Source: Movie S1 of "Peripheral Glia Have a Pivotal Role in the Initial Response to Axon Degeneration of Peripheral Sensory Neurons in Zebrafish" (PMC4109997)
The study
The authors use living zebrafish larvae in which cranial sensory neurons carry a bacterial nitroreductase (Ntr). This enzyme converts the prodrug metronidazole (Met) into cytotoxic products, a method meant to damage only the cells that express it. They study the neurons and the response of surrounding cells.

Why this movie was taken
It is part of the basic description of the model. One 4-day-old Tg(p2rx3.2:gal4vp16;UAS:nsfB-mcherry) larva is filmed in 10 mM Met. Red is the Ntr-mCherry fusion protein, expressed in a variable subset of sensory neurons of cranial nerves V, VII, IX and X: cell bodies in ganglia, axons, and their terminal field in the hindbrain (plexus). Single panel, apparently epifluorescence; anterior left, dorsal top. No clock or scale bar is visible. The caption gives 18 h of treatment and one image per 12 min; the file has more distinct frames than this implies, so time per frame is unsure.

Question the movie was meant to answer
Does the mCherry-labelled tissue change during Met exposure, and if so how, where and when?

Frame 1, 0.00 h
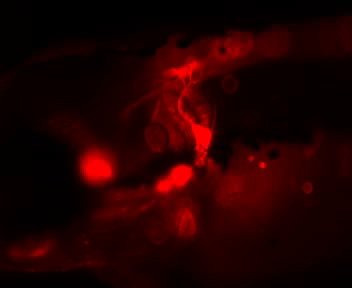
Cranial sensory neurons of nerves V, VII, IX and X link the larva's head, pharynx and viscera to its brain. Each soma sits in a peripheral ganglion, sends one axon to the tissue it senses and another into the hindbrain. The facial, glossopharyngeal and vagal axons share one terminal plexus there, while trigeminal axons run in a separate lateral tract (PMC6415755). Here a variable subset of these neurons makes Ntr-mCherry, so the label marks both their anatomy and the cells able to turn Met into a toxic product. The experiment asks whether those neurons break down, and whether somata, axons or terminals go first.

At the start the pathway looks intact. A wedge-shaped ganglion behind the ear region, probably vagal by position, narrows dorsally into a smooth, unbroken central axon bundle that splits into fine branches just below a compact plexus. Its ventral end resolves into small rounded units, probably individual somata; this texture alone does not indicate damage. More anterior ganglia, perhaps facial/glossopharyngeal and trigeminal, form dense rounded clusters, and a fainter fibre tract, perhaps facial or trigeminal central axons, runs forward from the plexus. The brightest ganglia are saturated, so an early loss of Ntr-mCherry there could be hidden. The weak haze over skin and yolk is probably autofluorescence and out-of-focus light rather than neurons.

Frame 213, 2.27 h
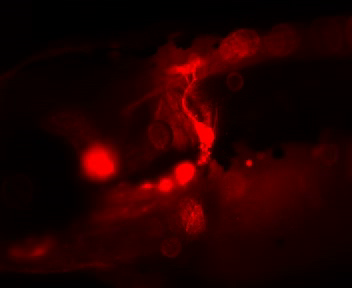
The neurons still hold together after about two hours in Met. The probable vagal ganglion keeps its central axon bundle, which runs unbroken and undimmed to its fine branches and the plexus, so neither axons nor terminals show beading or gaps. Some lag is expected: Met must enter the larva, be reduced by Ntr and damage the neurons before death becomes visible. Other work on this line reports the first deaths and distal axon changes at about 2 h (PMC4749159), so damage may exist below what this view can show.

The probable facial/glossopharyngeal lobes now look rounder and more separate, and a small third labelled unit lies in front of them. That unit was already visible briefly at 0.37 h, so it is probably an existing cell group coming into focus as the larva shifts slightly. The somata at the ventral tip of the vagal ganglion look a little more distinct; early rounding is possible, but focus could explain this too.

A small bright body behind the ganglion is not part of it: it wanders from the start and moves forward between about 1.6 and 2.3 h while the neurons stay put. It is probably a motile cell, perhaps a leukocyte, and it moves before any damage is visible.

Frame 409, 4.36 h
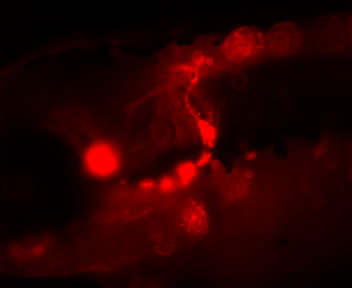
The probable vagal neurons now begin to come apart, with their central terminals first. The plexus dims from about 2.6 h and has lost over a third of its contrast by 4.36 h; the axon bundle follows from about 3.1 h and becomes thinner but stays traceable. The fainter tract running forward from the plexus keeps its contrast, so a general loss of focus does not explain this.

At about 3.0 h a bright body appears at the fork of the bundle. It leaves the axon by 3.3 h and moves along the posterior side of the plexus, reaching its dorsal edge by 4.0 h, while a second body collects at the fork by 4.36 h. A phagocyte carrying newly engulfed Ntr-mCherry would explain this path better than a drifting axon fragment, but no phagocyte marker shows it. A faint ring beside the plexus was already there by 0.5 h, so it is probably a surface cell rather than a sign of damage.

The ganglion changes too: its bright area shrinks after 3.3 h, and between 3.8 and 4.36 h its ventral somata separate from the main mass, probably as cells shrink and lose contact. Saturation may hide earlier injury in the somata. The trigeminal cluster shows no loss and grows slightly broader, so the groups are not failing in step.

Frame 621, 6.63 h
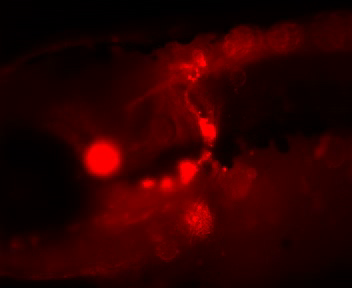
The probable vagal neurons go on breaking down, and the damage now runs along the whole visible central pathway. The middle of their axon bundle falls to about half its starting contrast by roughly 5.5 h and is a thin, uneven thread at 6.63 h, probably because axons fragment and lose Ntr-mCherry. The tract running forward from the plexus still keeps its contrast. In the plexus, label gathers in irregular lumps that shift along the fork from frame to frame. The ganglion's main mass becomes smaller and more lobed, and its ventral somata shrink from a solid clump to thin remnants, so somata are now clearly failing too.

Behind the ganglion, a second small body joins the one that has wandered there from the start, and by 6.63 h it lies close to the ventral remnants. Other work on this line reports phagocytosis of neuronal debris, dependent on peripheral glia, and macrophage recruitment from about 5 h (PMC4749159). Movement alone does not show that these bodies carry debris, because one moved here before damage was visible.

The trigeminal cluster enlarges and rounds up, to nearly a third bigger than at the start. Swelling of injured somata is possible, but so is a shift into sharper focus. Damage therefore remains uneven, perhaps reflecting different Ntr levels or Met access.

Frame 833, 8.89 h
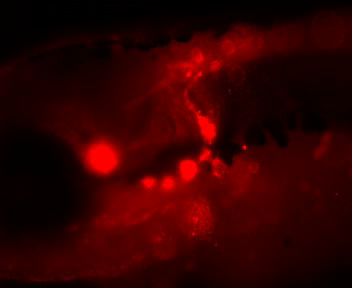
The probable vagal neurons are now breaking up more slowly, and the main change there is in how their remains are distributed. In the plexus, the lumps separate into discrete rounded bodies, one of which brightens at the posterior edge at about 8.1 h and stands clear by 8.5 h. The axon thread fades little further, and the ganglion's main mass stays saturated, so some Ntr-mCherry persists there, though that does not show the cells are alive.

Label gathers again below the ganglion: the ventral remnants become fuller and brighter from about 8 h, and a lumpy, partly hollow body forms just behind them by 8.7 to 8.89 h, where a small labelled body had lingered. A phagocyte filling with neuronal debris would look like this, as would a swollen, blebbing neuron. Farther back, a small bright body stays almost in place from 7.0 h.

The anterior neurons change for the first time in the other direction. From about 7.5 h the trigeminal cluster loses its earlier enlargement and shrinks by about a fifth, and the tract running forward from the plexus loses about 40% of its contrast. Delayed injury of these neurons would explain both, but nearby ventral tissue dims too, so a tilt out of focus is possible.

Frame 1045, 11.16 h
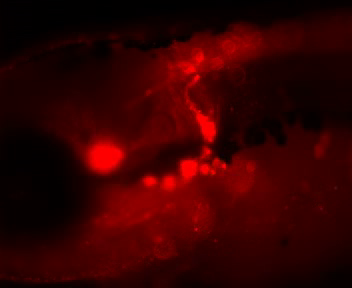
The remains of the probable vagal neurons are now being rearranged more than lost: the lower axon thread and the ganglion's main mass change little, while material around them keeps regrouping. At the top of the thread, label forms an elongated segment at 9.6 h, rounded bodies by 10.0 to 10.5 h, and an elongated segment again at 10.8 to 11.16 h. A mobile body changing shape along the axon's path, perhaps a phagocyte or glial cell, would explain this better than a surviving piece of axon.

By 9.27 h a labelled body abuts the largest facial/glossopharyngeal lobe and stays there through 10.79 h; by 11.16 h it is separate and round, next to several small bright bodies where the hollow body had been. Phagocytes carrying or dividing up Ntr-mCherry debris would explain this, but so would a detached, fragmenting soma. The small body behind the ganglion, nearly stationary since 7.0 h, is gone by 11.16 h; it may have moved, been engulfed or left focus.

The tract running forward from the plexus fades to under half its starting contrast by 10.0 h and then holds. The trigeminal cluster's shrinkage also levels off by about 9.7 h. A posterior bulge appears on it at 10.03 h, disappears, and returns at 11.16 h, possibly from a labelled body beside it.

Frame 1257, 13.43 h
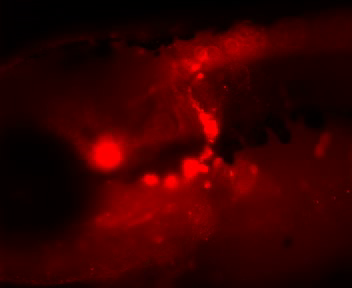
Labelled bodies keep working along the top of the probable vagal axons, and the pathway's visible link to the plexus comes and goes. The elongated segment still joins the thread to the plexus at 11.3 h; by 11.53 h two rounded lumps lie there instead, and from about 11.9 to 12.3 h one gathers into a round body close above the broken end of the thread. By 13.2 to 13.43 h a faint strand again runs from the thread to a labelled body. Similar brief gaps occurred near 8.2 and 10.5 h, so this is not a clean, one-time axon break. The link may consist largely of mobile debris-laden cells lying along the axon's path, perhaps phagocytes or glia, beside a fragmented axon. Below it the thread stays granular and the ganglion's main mass changes little.

Ventrally, the round body beside the largest facial/glossopharyngeal lobe rejoins it by 12.29 h and stays through 13.43 h, while smaller bodies behind it regroup. Repeated contact and separation suits a mobile phagocyte better than simple drift, but is not proof.

The trigeminal cluster loses its posterior bulge by 13.43 h, and its size changes little overall.

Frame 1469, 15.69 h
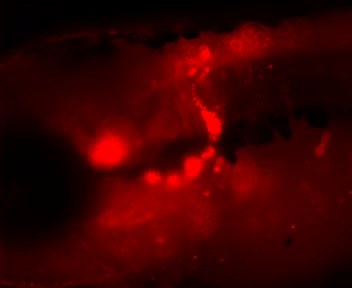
The remains of the probable vagal neurons are still being repackaged, and their thread now loses its last clear link to the plexus. The ganglion's main mass keeps its outline. At the top of the thread, the body below the plexus elongates from about 14.9 h and its tail meets the thread in one continuous line at 15.0 to 15.2 h; by 15.5 h the tail is gone and a gap remains through 15.69 h, below two small bodies and a compact round one above them. A phagocyte or glial cell stretching along the axon's path and then withdrawing would explain this, as would further fragmentation of dead axons.

The protrusion on the largest facial/glossopharyngeal lobe separates into a round body, looks like small pieces at 14.56 h, rounds up again by 14.8 h and is gone by 15.0 to 15.3 h, leaving a smoother lobe. This suits a mobile body leaving better than part of the ganglion dying. Small labelled bodies behind it keep regrouping.

The trigeminal cluster gains a ventral bulge at about 14.3 to 14.56 h, which shifts to its anteroventral margin by 15.0 h and still broadens the cluster there at 15.69 h. A labelled body moving around the cluster fits this better than swelling, though the edge also blurs.

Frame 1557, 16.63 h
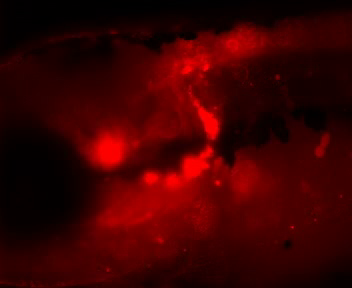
The probable vagal neurons' debris keeps turning over, most clearly in the plexus. The compact round body there resolves into a bright-rimmed ring by 16.16 to 16.32 h, then is gone by about 16.4 h, leaving two lumps and fine specks. A phagocyte that held Ntr-mCherry at its rim and then moved off or burst would fit, but so would a swollen remnant rupturing or leaving focus. Below it, the ganglion's main mass and axon stump persist with little change, and the gap between the stump's thin, faint tip and the plexus remains open.

Beside the trigeminal cluster, the body that had broadened its anteroventral edge separates at about 15.95 to 16.00 h and is gone by about 16.1 h, leaving a rounder outline. It could be a passing debris-laden phagocyte or a shed soma fragment.

The largest facial/glossopharyngeal lobe turns irregular from 16.47 h, bulging posteriorly again. Renewed contact with mobile debris is likely, though late damage to its own somata is possible.

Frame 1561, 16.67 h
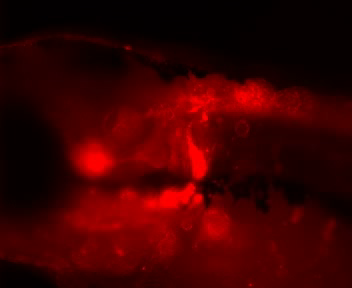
The larva itself has moved: its head and trunk turn together between two adjacent frames, far faster than the neurons have been changing. A twitch or slipping in the mount could explain this. The probable vagal ganglion now also lies closer to the plexus, which suggests some roll that changes the viewing angle and focal plane. New outlines here therefore should not be read as new injury.

The ganglion's main mass and tapering axon stump survive the shift, and the stump still shows no clear link to the lumps under the plexus, so the gap is probably not just a product of the earlier view. The facial/glossopharyngeal lobes merge into one streak, probably from overlap together with the material already bulging from the largest lobe, and the front ones fade into haze, most likely from defocus. A faint fibre now runs back from the trigeminal cluster, possibly a surviving central axon. Speckled rings appear well away from the neurons, further support for surface cells as the source of some rings.

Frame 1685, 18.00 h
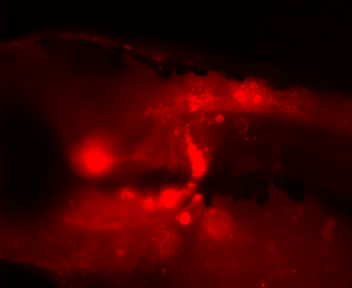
Labelled remains of the dying neurons are still on the move, in different directions, while the probable vagal ganglion stays put, so larval movement cannot explain it. Material leaves the rear of the facial/glossopharyngeal group ventrally by 16.90 h, rounds into a compact body by 17.34 h and then barely moves. Its departure leaves a rounder lobe and a thin beaded strand. The lump under the plexus likewise moves posteriorly and rounds up by about 17.2 h, then lingers. Moving, then rounding and pausing, suits phagocytes loaded with Ntr-mCherry debris, though without a phagocyte marker this remains a guess.

The vagal ganglion's main mass and beaded axon stump persist, as do the trigeminal cluster and its faint posterior fibre. After 18 h, then, visible loss is uneven: the hindbrain plexus and the vagal central axons have broken down most, but lasting label does not prove the remaining somata are alive.

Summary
Cranial sensory neurons carry signals from the head, pharynx and viscera through peripheral ganglia to the hindbrain, where facial, glossopharyngeal and vagal axons share one plexus (PMC6415755). Here, Ntr-mCherry marks the neurons that can convert Met into a toxic product. The probable vagal pathway stayed continuous through 2.27 h. The plexus dimmed from about 2.6 h and the axon bundle from about 3.1 h; between 3.8 and 4.36 h the ventral somata separated from the ganglion. The bundle was down to about half its contrast by 5.5 to 6.6 h, then changed slowly. From 3.0 h labelled bodies moved along the fork, plexus and ganglia, as phagocytes might. The thread's link to the plexus came and went between about 8 and 15.2 h and then stayed open. The trigeminal cluster enlarged until about 7 h, then shrank, while the tract running forward from the plexus faded between 7.5 and 10 h. At 16.67 h the larva shifted, so later outlines are hard to compare with earlier ones. At 18 h the main vagal mass, the trigeminal cluster and the larger facial/glossopharyngeal lobes were still labelled, though not necessarily alive.

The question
Yes, the labelled tissue changes, but the movie answers where and when only partly. Comparing 0.00 with 6.63 h shows the clearest damage: the plexus fragments, the vagal axon bundle thins and the ventral somata shrink. The visible onset falls at 2.6 to 4.36 h, plexus first. The forward tract kept its contrast through 6.63 h, so defocus alone does not explain the loss. Later fading of that tract and of the trigeminal cluster could be delayed injury or a tilt. Saturation prevents a firm order between somata and terminals. With one larva and no Met-free or Ntr-negative control, the movie cannot prove that Met caused the damage or that unlabelled cells were spared. Times are approximate: the file holds about 280 images, which over 18 h means one per 4 min, not 12.

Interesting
1. The plexus visibly fails before most of the ganglion. This could mean that distal compartments are more vulnerable, as reported for this line's distal axons at 2 h (PMC4749159), or that saturation hides earlier soma injury. Confidence is moderate for the visible order and low for the cause. Unsaturated confocal imaging of single neurons with a death reporter, with and without Met, would test it.

2. A bright body appears at the axon fork at 3.0 h and travels along the plexus by 4.0 h, and later bodies touch, separate, stretch and round up. Phagocytes could be redistributing debris; other work implicates peripheral glia and macrophages (PMC4749159). However, one body wandered behind the ganglion before any damage, and neutrophils patrol this region in an untreated larva of the same study, so movement alone is not a response to injury. Confidence is high that material moves and low to moderate that phagocytes carry it. Labelling glia and macrophages, then removing each, would test this.

3. Diffuse signal across the head and ventral tissue is flat until about 3 h, then roughly doubles by 16.63 h. It starts as the plexus fails, which would fit released mCherry, but Met-related autofluorescence or tissue stress could also contribute. It rises in the study's panther and foxD3 mutant larvae in Met too, starting a few hours later. Confidence is high for the rise and low for its source. Ntr-negative siblings in Met, spectral imaging and fixed exposure would separate these.

